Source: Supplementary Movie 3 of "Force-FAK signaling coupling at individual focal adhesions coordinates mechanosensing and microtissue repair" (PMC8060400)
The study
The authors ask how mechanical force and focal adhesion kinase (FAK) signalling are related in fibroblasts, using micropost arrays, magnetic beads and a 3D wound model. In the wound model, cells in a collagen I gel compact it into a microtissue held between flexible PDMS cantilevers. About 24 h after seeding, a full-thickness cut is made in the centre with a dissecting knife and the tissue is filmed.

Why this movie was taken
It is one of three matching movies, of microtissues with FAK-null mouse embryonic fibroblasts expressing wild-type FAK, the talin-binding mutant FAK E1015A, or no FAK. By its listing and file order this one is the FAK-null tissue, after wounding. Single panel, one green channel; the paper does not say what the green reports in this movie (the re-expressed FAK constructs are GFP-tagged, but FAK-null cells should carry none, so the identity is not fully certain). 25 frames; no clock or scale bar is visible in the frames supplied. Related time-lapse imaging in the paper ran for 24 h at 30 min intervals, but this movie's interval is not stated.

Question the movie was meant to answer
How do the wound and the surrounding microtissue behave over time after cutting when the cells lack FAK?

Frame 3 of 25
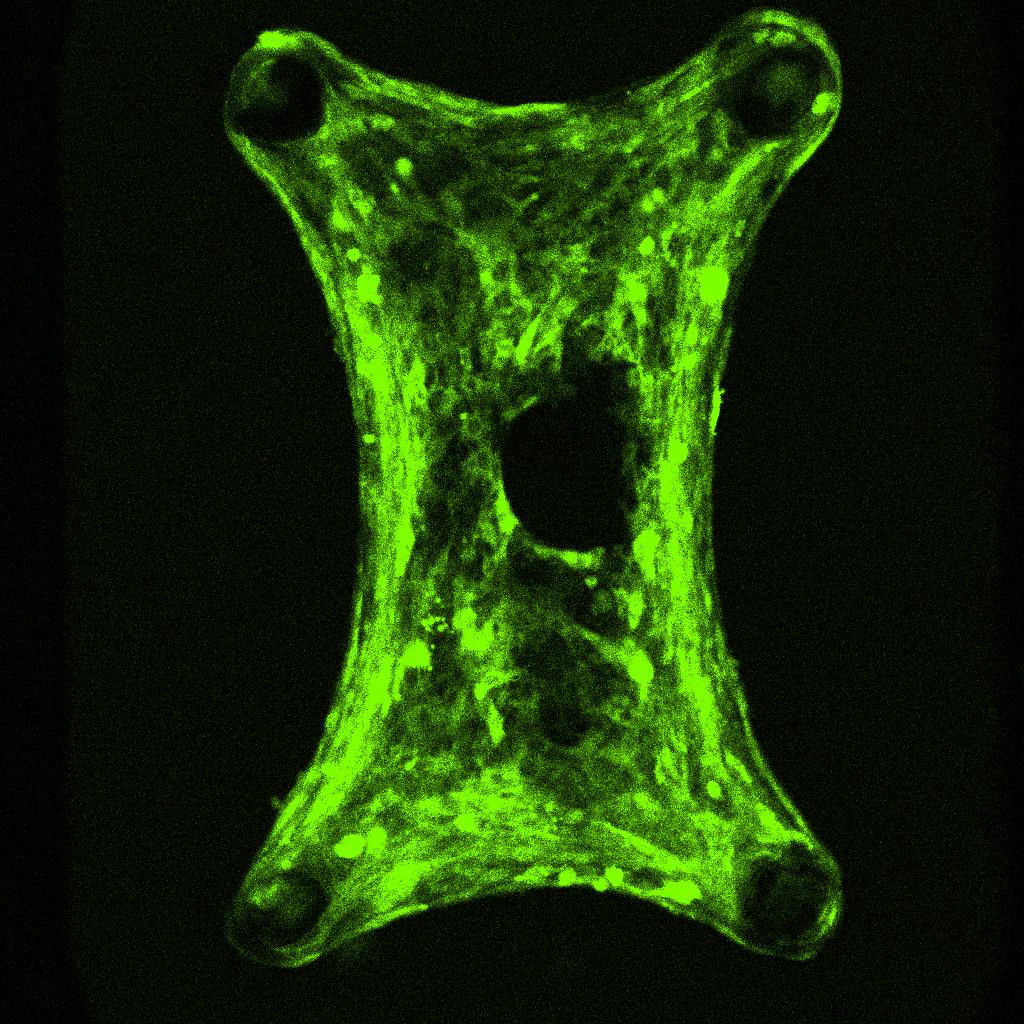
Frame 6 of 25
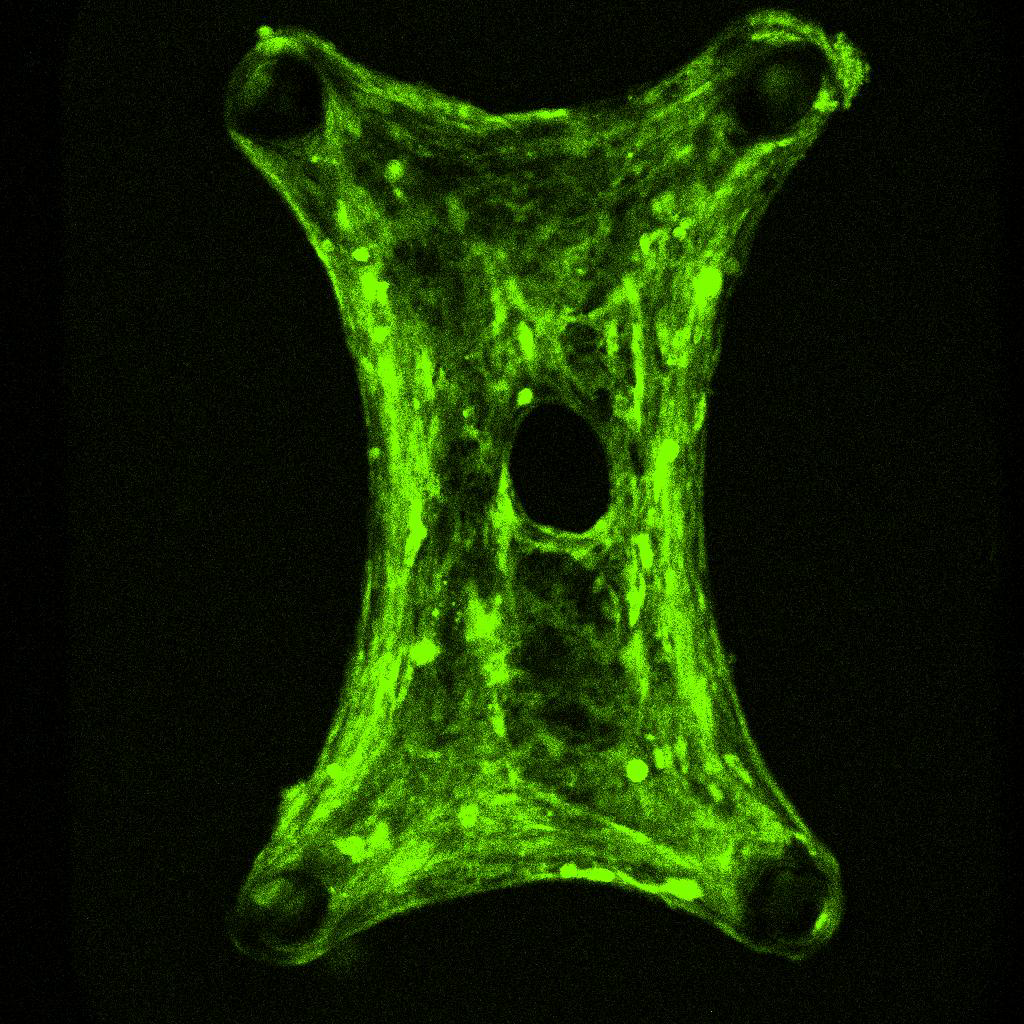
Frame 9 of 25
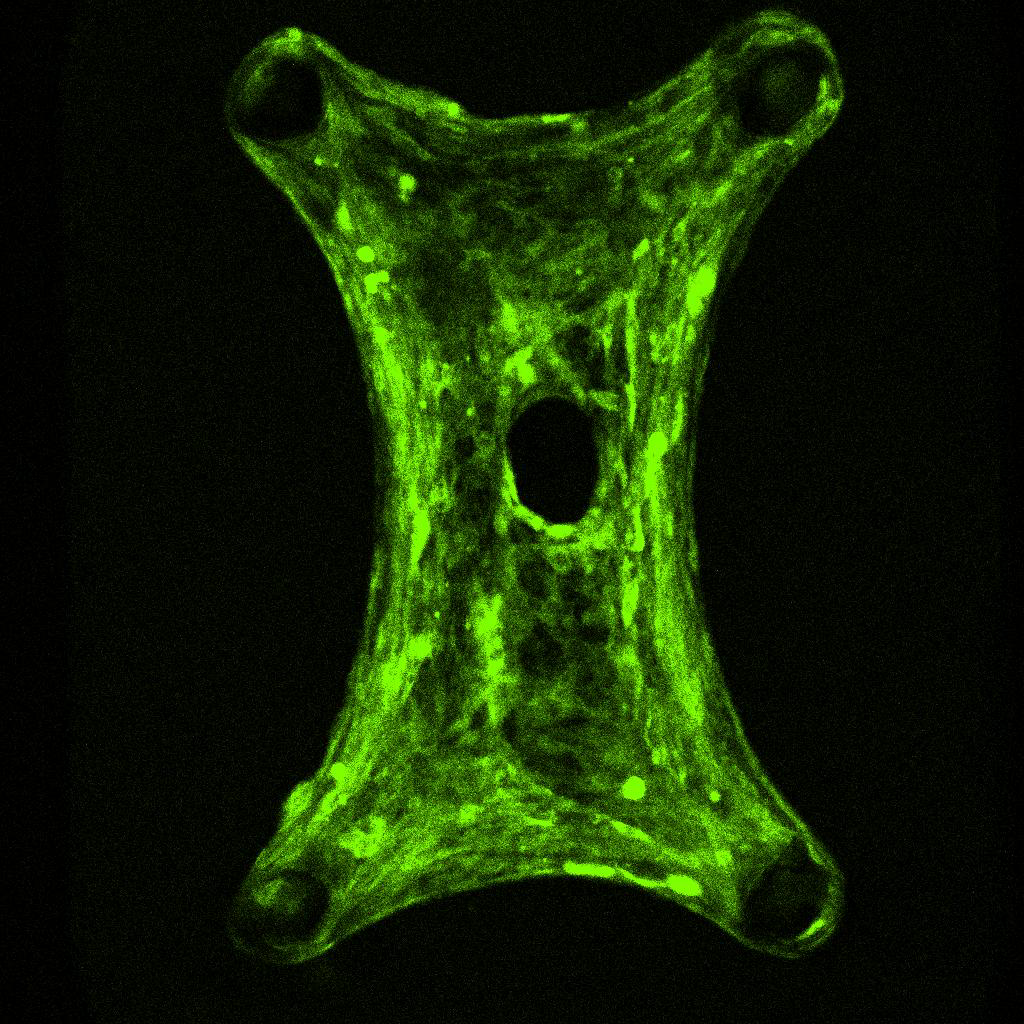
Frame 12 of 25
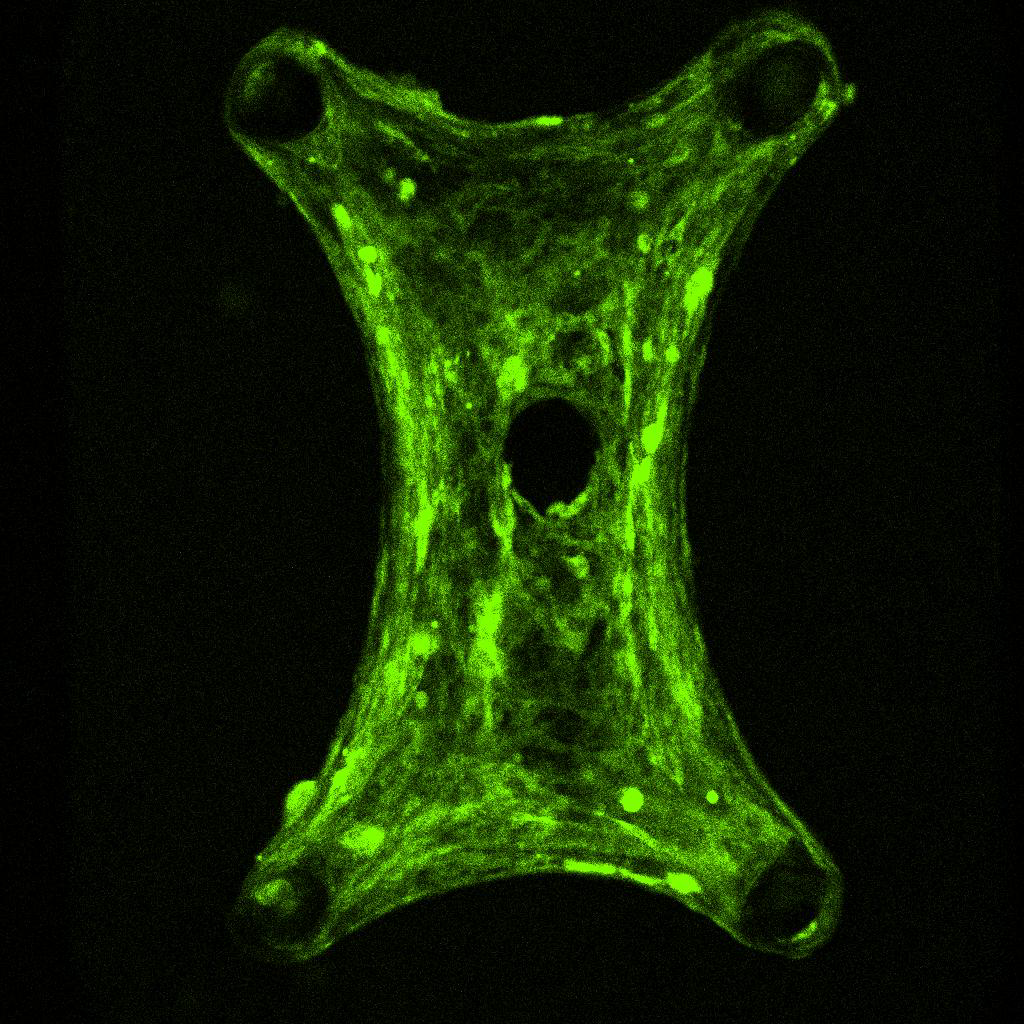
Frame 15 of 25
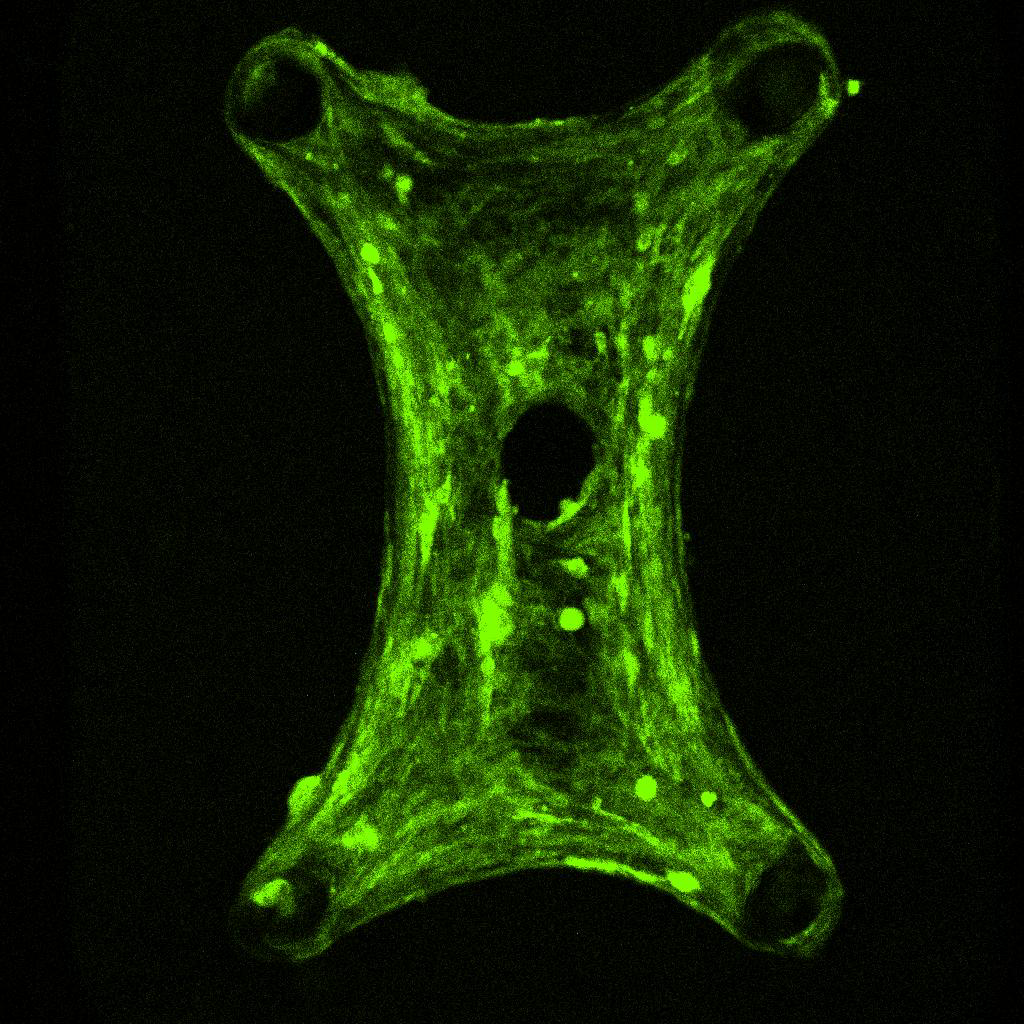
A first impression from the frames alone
A pinched-off corner of the wound fills while the main hole stalls. Seen: the irregular upper corner is bridged around frames 3-4, leaving a small rounded dim pore above the main gap. The pore persists, is crossed by cells, and is no longer distinct by about frame 17, when the main hole is stalled or widening. Inference: filling ability may not be lost but limited by size or curvature, with small gaps bridged and larger ones left stable. Part of the early area loss may then be splitting of the wound rather than rim advance. The pore may retain a thin floor of matrix or cells, which would make filling easier.

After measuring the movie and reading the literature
A wound corner is covered before it separates
In one cut tissue made of cells lacking the protein FAK, a ragged corner of the wound gained signal while still joined to the main hole, so the small 'pore' left behind looks like a dim, thin patch of tissue and not a separate open hole that later closed.

Limits first. This is one corner in one FAK-null tissue, with no depth data, no matrix label and no graded wounds. A size limit on closure, and whether the patch is a through-hole, cannot be tested here.

The movie shows a ragged cut becoming one smooth hole that then stalls. The first reader saw an upper corner become a separate pore that filled, and wondered whether cells without FAK can close small gaps only.

The dim patch is real. It lies above the hole from frame 4, cells cross it, and it blends in at about frames 16-20. The main hole falls from 28276 px to 6823 at frame 12, re-widens to 8083 and ends at 7175.

The order of events differs. The corner is as dark as open background in frame 1. By frames 2-3 its upper part holds roughly 20-45% of tissue signal while its lower part still opens into the hole. Once detached it is brighter than a painted open hole of the same outline, in 5 of 5 null readings (the margin in frame 5 is narrow). A thin cover therefore came before isolation. What the cover is made of, and how it got there, was not tested. Slack tissue moving into focus remains possible. Its darkest point barely changes from frame 5 to 17, so the later 'filling' is mostly loss of dim area with a late rise in signal, not steady thickening.

Pockets are not special to cells without FAK: 16 of 16 wild-type and 14 of 14 E1015A readings are also brighter than open holes, and E1015A ends its early phase with a similar smooth ellipse. These are repeated readings from one tissue each, with a cut-off I chose. An E1015A hole of about 7300 px later closes to 2202 while the null hole of similar size does not, which speaks against size alone. The corner accounts for 3-22% of the early area loss, depending on threshold.

The nearest paper opened, PMC4799373, already describes edge smoothing, thin-layer closure and a FAK-dependent late phase in this model. What is left as new is a detail. The source text says null wounds keep constant area, yet in Fig. 5b the smallest of five distinguishable null wounds reaches about zero near 12 h. That single, unremarked and ambiguous trace supports a size limit better than this corner does.

Verdict: a real but ordinary edge-smoothing event. The size-limit idea stays open and weakly supported.

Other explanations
1. Size- or curvature-limited filling of separate open gaps (first reader). For: in Fig. 5b NULL, 1 of 5 distinguishable wounds, the smallest (about 3,000-5,000 um2), falls to about zero near 12 h while 4 of 5 persist at about 20,000-45,000 um2; the one E1015A wound that stays open also starts largest. Against here: the patch was not open when separate. The E1015A hole at similar size (7739 px f5, 7299 f9) pauses and then closes to 2202, whereas the null hole stays at about 7000-8000, so size alone does not decide the outcome; 1 tissue each. Published closure rate in normal tissue is independent of initial size. About 0.12 for this corner. 
2. Tissue not cut through its full depth, or slack tissue rising into focus. For: fast veil (1-2 frames), haze at the lower end of the wound in f1. Against: the corner reads background in f1. Cannot be excluded without depth data. About 0.15. 
3. Focus, bleaching or threshold artefact. Background falls from 9.5 to 4.6 and saturation from 3.27% to 0.38%, but ratios to tissue rise and the main-hole edge stays sharp. About 0.03.

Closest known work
Nearest: PMC4799373 (opened), same wound model. Rough edge smooths to an ellipse; contraction, then fibronectin scaffolding; late thin-layer closure that thickens; closure rate independent of initial gap size; PF-228 mainly blocks the phase after 8-10 h. Same: edge smoothing and FAK-dependent late phase. Left as new: one veiled, pinched-off recess seen in FAK-null tissue, a small descriptive detail. 
PMC3764044 (opened): fibroblasts fill scaffold pores, small ones first, with a preference for high curvature; normal cells, fixed scaffold, days. 
PMC10017124 (opened by search terms): cut and laser-ablated microtissues; nothing found on a closing-size threshold. 
PMC4510701 and PMC12527913 (abstract openings only): epithelial gap geometry and edge curvature; different tissue.

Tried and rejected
Finding the pore at open-hole thresholds (12, 20): only specks of at most 148 px in frames 4-8, while the same detector finds the main hole, E1015A holes down to 1641 px and small WT remnants. Blur alone as the reason the pore is not black: not supported. Splitting as the main cause of early area loss: 3-22% depending on threshold, a minority at every one tried. Steady thickening of the veil: not supported, minimum flat f5-17. File mix-up, raised because the paper reports lower contraction for null: widths narrow 29.8% (null), 31.6% (WT) and 30.1% (E1015A) in the movies, so no single movie is singled out; the mismatch with Fig. 5f is unresolved. Critical wound size in stromal microtissues: no direct report found.

